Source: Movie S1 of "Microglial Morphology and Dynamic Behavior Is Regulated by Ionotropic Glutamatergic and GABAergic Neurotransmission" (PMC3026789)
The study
The authors film microglia, the resident immune cells of the nervous system, in flat-mounted retinal explants from 3 to 8 week-old CX3CR1+/GFP mice, and test whether neurotransmitter agonists and antagonists affect the shape and process movements of these cells.

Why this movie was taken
It follows one representative GFP-labelled microglial cell while the solution flowing over the explant is changed. Frames labelled "Baseline" are in oxygenated Ringer's solution, "NBQX" in Ringer's with 10 µM NBQX (a blocker of AMPA and kainate glutamate receptors), and "Wash" in Ringer's again. Single panel; each frame is a merged confocal Z-stack, shown in inverted grey, so dark is GFP signal (cell body and processes). Frames are 10 s apart, 150 frames, at 32°C. The printed clock reads 0 sec in the first frame and 480 sec in the last; as this is shorter than 150 frames at 10 s, it probably restarts with each solution (not stated). A scale bar appears in some frames; its length is not given for the movie.

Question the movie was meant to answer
Do the shape, size or movements of the cell and its processes differ between the three solutions, and if so, how and when?

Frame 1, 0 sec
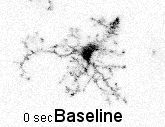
This microglial cell is a resident immune cell of the retina, surveying the neurons and synapses around it. GFP made from the fractalkine receptor (CX3CR1) locus fills its cytoplasm, so the signal reports cell shape, not receptor activity. In healthy retina and brain, microglial somata stay almost fixed while actin-driven processes extend and retract over seconds to minutes, sampling the parenchyma and responding to cues such as extracellular ATP.

In Ringer's solution the cell has the ramified form of a surveying microglia: a compact, angular soma gives off several slender, repeatedly branching processes, many ending in small tufts or bulbous tips. The arbor is uneven, with one long process curving far from the soma on one side, shorter branches fanning out on the other, and a dense terminal clump on another. Breaks along some branches are probably stretches too thin to resolve. The fragments at the edge of the field may belong to neighbouring microglia, which usually tile the tissue.

NBQX will test whether ongoing AMPA/kainate transmission helps sustain this arbor and its motility. Any effect could be indirect, through neuronal activity and ATP release, rather than through receptors on the microglia. One frame shows form only; motility has yet to be seen.

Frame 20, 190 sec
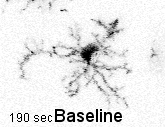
The microglial cell is surveying: it keeps its soma anchored while remodelling its fine branches over tens of seconds, which supplies the motility the first frame could not show. Extension and retraction run side by side. The process nearest the soma's lower corner pushes past its old bulbous end by about 100 sec and now carries a forked tip, while the long curved process raises side branchlets that nearly close a loop by 60 sec, then largely loses them, along with its hooked end. The distal clump opens into distinct arms, and the fine tangle below the soma thins.

The main branches persist, so gains and losses seem roughly balanced. Local actin assembly and disassembly at individual tips probably drive this, since neighbouring branches act independently. With no shared direction, nothing here suggests attraction to an injury. Neighbouring fragments also become more visible, perhaps as their processes extend, although a small focus shift could contribute. This ongoing turnover is the reference for NBQX.

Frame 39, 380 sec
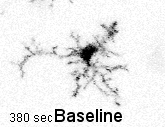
The microglial cell keeps surveying from an anchored soma, but over this interval its tips retract somewhat more than they extend. One arm of the distal clump shortens within about 30 sec and stays short. Near the soma, the loop on the long process opens by about 250-280 sec as one side is lost, leaving a stub. The longest lower branch pulls back, ending in a small detached-looking bulb, probably still joined by a neck too thin to resolve. Meanwhile, a new twig sprouts from the outer bend of the long process by 280 sec and reaches further by 380, and the hooked tip below the soma resolves into one straighter, thicker process.

Cytoplasm and membrane from withdrawn twigs may be reused in surviving branches. The neighbour's process beside the cell fades, so retraction or a focus shift could explain it. Because this slight trimming occurs in Ringer's alone, similar losses in NBQX would not by themselves show a drug effect.

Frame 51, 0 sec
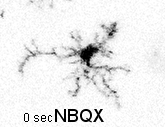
The microglial cell completes its Ringer's baseline still surveying from an anchored soma, and it enters NBQX with much the same arbor. Its twigs are short-lived: the twig on the outer bend of the long process is gone by about 420-440 sec, and the slender one below the soma fades by the first NBQX frame. Meanwhile the branch running sideways from the soma's lower corner becomes a continuous, darker process by 480 sec, perhaps because cytoplasm fills it or it shifts into better focus. The lower-left branch spreads sideways at its end.

The seemingly detached bulb disperses by 400 sec into a thin tip joined to its branch, supporting the hidden neck and making lasting retraction there unlikely.

The clock restarts with the solution, after a last baseline frame at 490 sec. The cell changes no more across the switch than between any two successive frames, so little time was probably cut there, although NBQX's arrival at the synapses remains unknown. There is no abrupt collapse or withdrawal; the sideways branch had changed before the switch, so NBQX need not explain it.

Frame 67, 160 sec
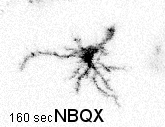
The microglial cell keeps its main processes under NBQX but sheds many of their fine side branches, so its arbor becomes simpler and smoother. The loss is gradual: the lower-left branch drops its sideways foot by 50-80 sec, the long process loses the twigs at its bend by 110-130 sec, and the distal clump folds in its side arm between about 70 and 150 sec. A loop beside the soma nearly closes at 80-110 sec, then opens. By 160 sec the tangle below the soma has cleared into straight branches, while the sideways branch thins near its base and has begun to draw back its far tip, from about 130 sec.

Motility continues at first: the longest lower branch shortens by 50 sec, then re-extends by 130-150. Gains and losses stay close for about the first 100 sec, much as in Ringer's. New growth then falls sharply while withdrawal goes on, so the cell simplifies partly because it stops replacing what it takes back. Less AMPA/kainate-driven activity may reduce ATP release and support for new twigs, but this is a guess. Neighbouring fragments also fade, so a focus shift could exaggerate the loss; the wash will test reversibility.

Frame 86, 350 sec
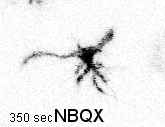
The microglial cell now draws in its main branches under NBQX, and it almost stops making new ones. The sideways branch, already withdrawing its far tip, loses about half its length by 220 sec and becomes a curled stub by 320 sec. The longest lower branch loses its far segment between about 170 and 260 sec and does not regrow. The lower-left branch and the upper twig also shorten, while the process bearing the distal clump becomes a shorter, smooth, thick club. The long curved process persists, slightly shorter at its tip and nearly free of twigs. New growth per minute drops to roughly a tenth of its Ringer's level while loss continues, so the arbor shrinks because extension fails as well as because branches retract.

As the arbor shrinks, the brightly filled cell body enlarges by more than a third, yet total GFP signal stays nearly constant. Cytoplasm is therefore probably pulled back into the soma and stubs, which also makes bleaching or uniform defocus an unlikely explanation. Faint threads remain where the lower and sideways branches lay, probably thin membrane tethers left as cytoplasm withdraws. Reduced activity-dependent ATP release remains a plausible but untested cause.

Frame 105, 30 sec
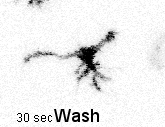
The microglial cell settles into a compact, reduced form late in NBQX: retraction slows to a near-plateau instead of continuing to collapse. The longest lower branch loses a little more of its tip by about 380-410 sec and then holds, and the upper twig on the soma shrinks away by about 410-440 sec. The long curved process barely changes in length. Stub tips still flex and change outline, so the cytoskeleton remains active, but gains and losses are both far below their Ringer's level: the cell is now nearly still as well as small. The club's neck thins and leaves a bulbous end, while the cell body stays enlarged.

The thread along the former sideways branch lasts throughout and does not move, supporting a real membrane tether; the lower thread dims to the limit of detection by 30 sec of wash.

The wash brings no clear regrowth yet. The lower-right stub turns its tip outward at 0 sec and is thinner and paler by 30 sec, while the club-ended process shows a short spike. These could be first extensions, but they are no larger than ordinary tip turnover. NBQX probably still lingers in the tissue, so reversibility remains undecided.

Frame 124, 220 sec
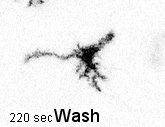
The microglial cell stays compact and almost motionless for about the first three minutes of wash, then begins to put out short side spikes before any long branch. Gains and losses stay at about their late-NBQX minimum. A small twig on the outer bend of the long process at about 130-160 sec is gone by 190, so it is only a brief trial. More durable spikes appear by 190-220 sec, one on the soma's upper shoulder and another on its flank facing the club. The shoulder spike grows where the former upper twig stood, and a faint thread marked that spot earlier in the wash, so regrowth may reuse a tether; this is a guess. The lower stubs become jagged and forked, and the middle one tapers to a point. This looks like renewed local actin protrusion, perhaps the first step of re-branching as NBQX clears, though overall reach has not recovered.

In the club-ended process, the neck thickens and the bulb becomes less distinct, probably because cytoplasm redistributes along it. Its earlier spike is gone, and the lower-right stub darkens but shortens slightly, so neither began sustained extension. The lower thread is visible again beyond the middle stub at about 200 sec, so that tether persists. Reversibility remains unproven.

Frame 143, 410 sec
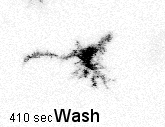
The microglial cell starts to re-branch around its compact core, with the lower side leading, but it does not regain its baseline reach. The lower-right stub lengthens from about 280 sec and by 380-410 sec splits into slender, paler tips, one ending in a detached-looking speck that is probably joined by a thin neck. A spike pushes out along the former sideways branch by 310 sec, roughly where its tether lay, but largely withdraws by 380. The tether may have guided it, though this is a guess. The upper-shoulder spike persists, and fine spikes fringe the soma and club base by 410 sec.

Retraction continues alongside: the middle stub shortens and loses its slanted tip, while the club narrows and pales, perhaps as cytoplasm moves into new protrusions. The long process keeps its length.

This favours partial recovery as NBQX washes out, with tip turnover resuming before sustained growth. The neighbour's fragment and several branches fade from about 350-380 sec, so a focus shift may hide some regrowth.

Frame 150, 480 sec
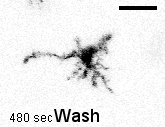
The microglial cell ends the wash by turning short spikes into slender branches, so extension now outpaces retraction around the soma. The lower-right branch lengthens as a single fine tip while its side twig, with the speck, withdraws after 430 sec. The upper-shoulder spike grows until about 460 sec and then holds, and a twig sharpens along the former sideways branch. The lower-left twig advances, draws back, then reaches out again with a bulbous tip by 480 sec. The thick base of the lower branches thins as these form, probably because cytoplasm and membrane move outward with renewed actin assembly.

Across the movie, the soma stays anchored: the arbor turns over in Ringer's, simplifies and shrinks in NBQX over minutes, then partly re-branches in wash without regaining baseline reach. This partial reversal argues against simple decline of the explant and fits a need for AMPA/kainate signalling, possibly indirect through ATP. One cell without a time-matched control cannot prove it.

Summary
Microglia survey neural tissue by holding the soma in place while processes extend and retract, driven in other work by actin turnover. Cytoplasmic GFP shows this cell's form. In Ringer's (baseline 0-490 sec), it remodels tips and twigs over tens of seconds while its main branches persist, with slight net trimming after 190 sec.

In NBQX, side twigs go first (about 50-160 sec). From about 110 sec new growth falls to roughly a tenth of its Ringer's level while withdrawal continues, and main branches shorten (about 130-350 sec) into thick stubs, a smooth club and a nearly bare long process. The cell body enlarges while total GFP stays nearly constant, so cytoplasm probably returns to it. From about 350 sec, the cell is compact and nearly still.

In wash, reach does not return at once. Lasting short spikes appear by 190-220 sec, and slender branches grow from about 280 sec. By 480 sec, the cell has regained only about a fifth of the lost process length, and its club is still shortening. Blocking AMPA/kainate receptors probably reduces neuronal activity and ATP release that sustains branching; neither was measured here. In other work, microglia in retina and hippocampal slices show no current to glutamate or AMPA, which favours an indirect route (PMC3630369).

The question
Yes, form and movement differ between solutions in this cell. Baseline 0 and 380 sec show a wide, twig-rich arbor with roughly balanced turnover. NBQX 350 sec shows a simplified arbor with about half the process length: extension nearly stops, and retraction continues for several minutes, then slows. Wash 220 sec is still compact but starting to spike, and wash 480 sec has finer, longer branches, though the territory spanned has barely widened. The soma stays in place throughout.

This movie alone answers the question partly, because it is one cell without a time-matched control, with incomplete recovery, possible focus shifts and unknown drug arrival time. Companion movies of the study strengthen the case: another cell simplifies and stills in NBQX in the same way, then sprouts side twigs when ATP is added with NBQX still present, and a third keeps its branches when NBQX and ATP arrive together. Each is a single cell. Speeds in microns cannot be given because the scale bar's length is not stated. The link is not universal: silencing neurons with tetrodotoxin slows hippocampal microglia without stripping their branches (PMC9946443), whereas reduced activity under isoflurane increases process outgrowth in awake-imaged cortex (PMC7402678).

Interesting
1. The cell leaves faint threads beyond shortened branches (NBQX 350 sec), and in wash two spikes grow roughly where threads lay, one along the sideways branch and one at the former upper twig. Threads could be membrane tethers that guide regrowth. I am fairly confident that threads exist, but unsure about guidance. Membrane-targeted fluorophore and super-resolution imaging could compare regrowth paths with old ones.

2. The cell retracts selectively: the long curved process loses twigs but keeps most of its length, while several branches opposite shorten greatly. Stable microtubules, adhesion or a local neuronal or vascular contact could anchor it. The difference is clear in this cell; its cause is a guess. Labelled microtubules, synapses and vessels, followed across many cells, would test this.

3. The cell loses twigs before main branches and regains spikes before reach. Fine protrusion and branch maintenance may therefore have separate controls. I am moderately confident of the order, since focus could hide thin twigs. Blocking P2Y12 in hippocampal slices stops targeted movement but spares resting shape and surveillance, which instead need the THIK-1 potassium channel (PMC5783715), so P2Y12 need not be the link here. Imaging an actin reporter during NBQX pulses, with ATP supplied or THIK-1 or other purinergic receptors blocked, could separate them.

